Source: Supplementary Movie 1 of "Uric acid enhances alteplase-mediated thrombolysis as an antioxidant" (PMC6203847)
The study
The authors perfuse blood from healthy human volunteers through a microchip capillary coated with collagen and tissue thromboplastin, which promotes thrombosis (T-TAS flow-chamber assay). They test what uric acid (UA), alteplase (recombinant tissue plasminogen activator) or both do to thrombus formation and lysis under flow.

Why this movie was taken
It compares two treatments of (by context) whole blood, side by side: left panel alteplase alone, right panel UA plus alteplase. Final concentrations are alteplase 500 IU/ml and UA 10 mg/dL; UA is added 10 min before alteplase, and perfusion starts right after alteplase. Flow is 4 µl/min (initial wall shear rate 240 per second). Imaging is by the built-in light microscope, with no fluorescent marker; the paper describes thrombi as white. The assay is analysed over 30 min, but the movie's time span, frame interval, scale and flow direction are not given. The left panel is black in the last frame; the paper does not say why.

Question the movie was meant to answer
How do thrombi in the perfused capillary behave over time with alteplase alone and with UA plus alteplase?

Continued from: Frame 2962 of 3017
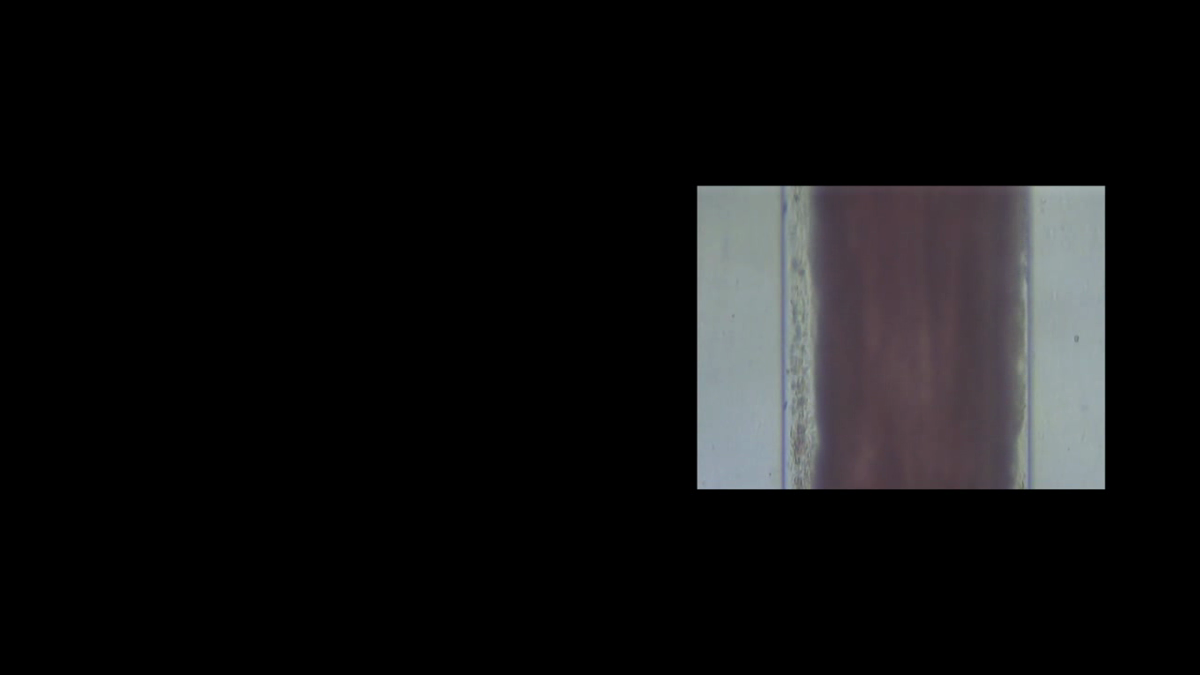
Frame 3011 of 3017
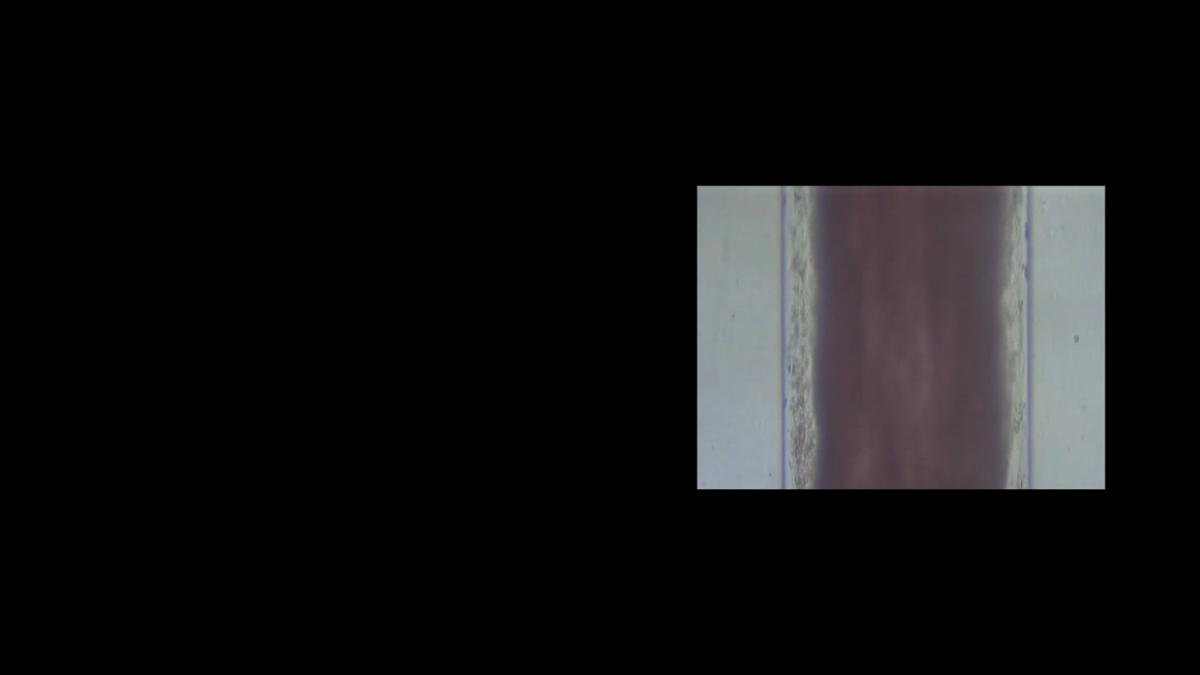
With UA plus alteplase, the thinner wall deposit is catching up with its neighbour, so deposition still outpaces lysis after the central thrombus was lost. Pale clot on that wall joins into a continuous granular layer, thickens inward about threefold and then becomes paler and more uniform, with a low bulge into the blood. Platelets and fibrin are probably filling gaps that held red cells, though compaction could add to this. The opposite layer barely thickens, holding near an eighth of the channel width, and keeps small reddish specks, probably trapped red cells; growth and loss may be nearly balanced there, as the alteplase-alone walls once suggested.

The central blood column keeps only faint streaks, with no new anchored aggregate clearly visible. The capillary is therefore open again but not protected: since the embolus left both walls visibly bare, the coating itself, perhaps with bound thrombin or residue too thin to see, still drives thrombosis despite both agents. The movie thus ends in renewed wall growth, and without the alteplase-alone view this late loss and regrowth cannot be attributed to UA.

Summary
Platelets captured on collagen and fibrin made by thromboplastin-driven thrombin build pale clot that displaces red cells. Alteplase opposes this by generating plasmin, while flow both feeds and tears the clot. The movie gives no time scale, so times are frame numbers.

Both capillaries start clot-free (frame 1), begin wall clot at about the same time, and carry deposits by 379, thicker on the walls with alteplase alone but already mid-lumen with UA. UA-side wall clot peels off as sheets, abruptly, between 949 and 979 while anchored mid-lumen aggregates grow in both. By 1821, alteplase-alone clot has also shifted into the lumen, its aggregates fusing into an arch while the wall layers fade gradually. That panel is black by 1828.

With UA plus alteplase, pale cover falls from about 70% to 50% of the lumen between 1513 and 1821, then clot opens and refills locally and regrows, and by 2584 a dense band joins its arms. Between 2857 and 2875 the whole plug is swept out, leaving bare walls. Wall layers regrow quickly and are nearly continuous by 3011, so lysis never permanently outpaced deposition.

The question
The movie answers this partly. Under both treatments, thrombi form on the walls, then enlarge and fuse mid-lumen while wall attachment weakens (frames 379 to 1821). Alteplase alone ends with a mostly filled, still filling lumen and no visible clearance; its later fate is unknown because the panel goes black. UA plus alteplase fills the lumen earlier, sheds its wall clot suddenly, loses thin clot while the other capillary gains, and finally embolises its central plug before wall clot regrows. This fits enhanced lysis or weaker anchorage with UA, but one unreplicated pair without an untreated or UA-alone panel cannot establish it.

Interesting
Wall clot detaches as intact sheets within 6 to 12 frames with UA (949 to 979), but fades over some 300 frames with alteplase alone (1513 to 1821). Plasmin may cut fibrin at the wall, or narrowing may raise shear until adhesion fails. I am confident of the contrast, not the cause. Labelling platelets and fibrin, with and without a plasmin inhibitor and at controlled shear, would separate these.

The central UA-side plug leaves whole after consolidating: dense clot spans the channel at 2863, its rear edge is passing at 2869, and only blood remains at 2875. Embolisation is clear; whether plasmin weakened the anchorage is not. Pressure traces, and downstream collection of fragments and D-dimer, would test this.

Wall clot rebuilds on bare walls within about 40 frames of that loss, far sooner than the first deposits, which took about 140 frames to appear (if the frame interval is constant). The coating probably stays active, perhaps primed by bound thrombin, or alteplase has weakened. Thrombin or platelet inhibitors, or fresh alteplase, added after clearance, with fluorescent fibrinogen and labelled platelets, could show what drives it.

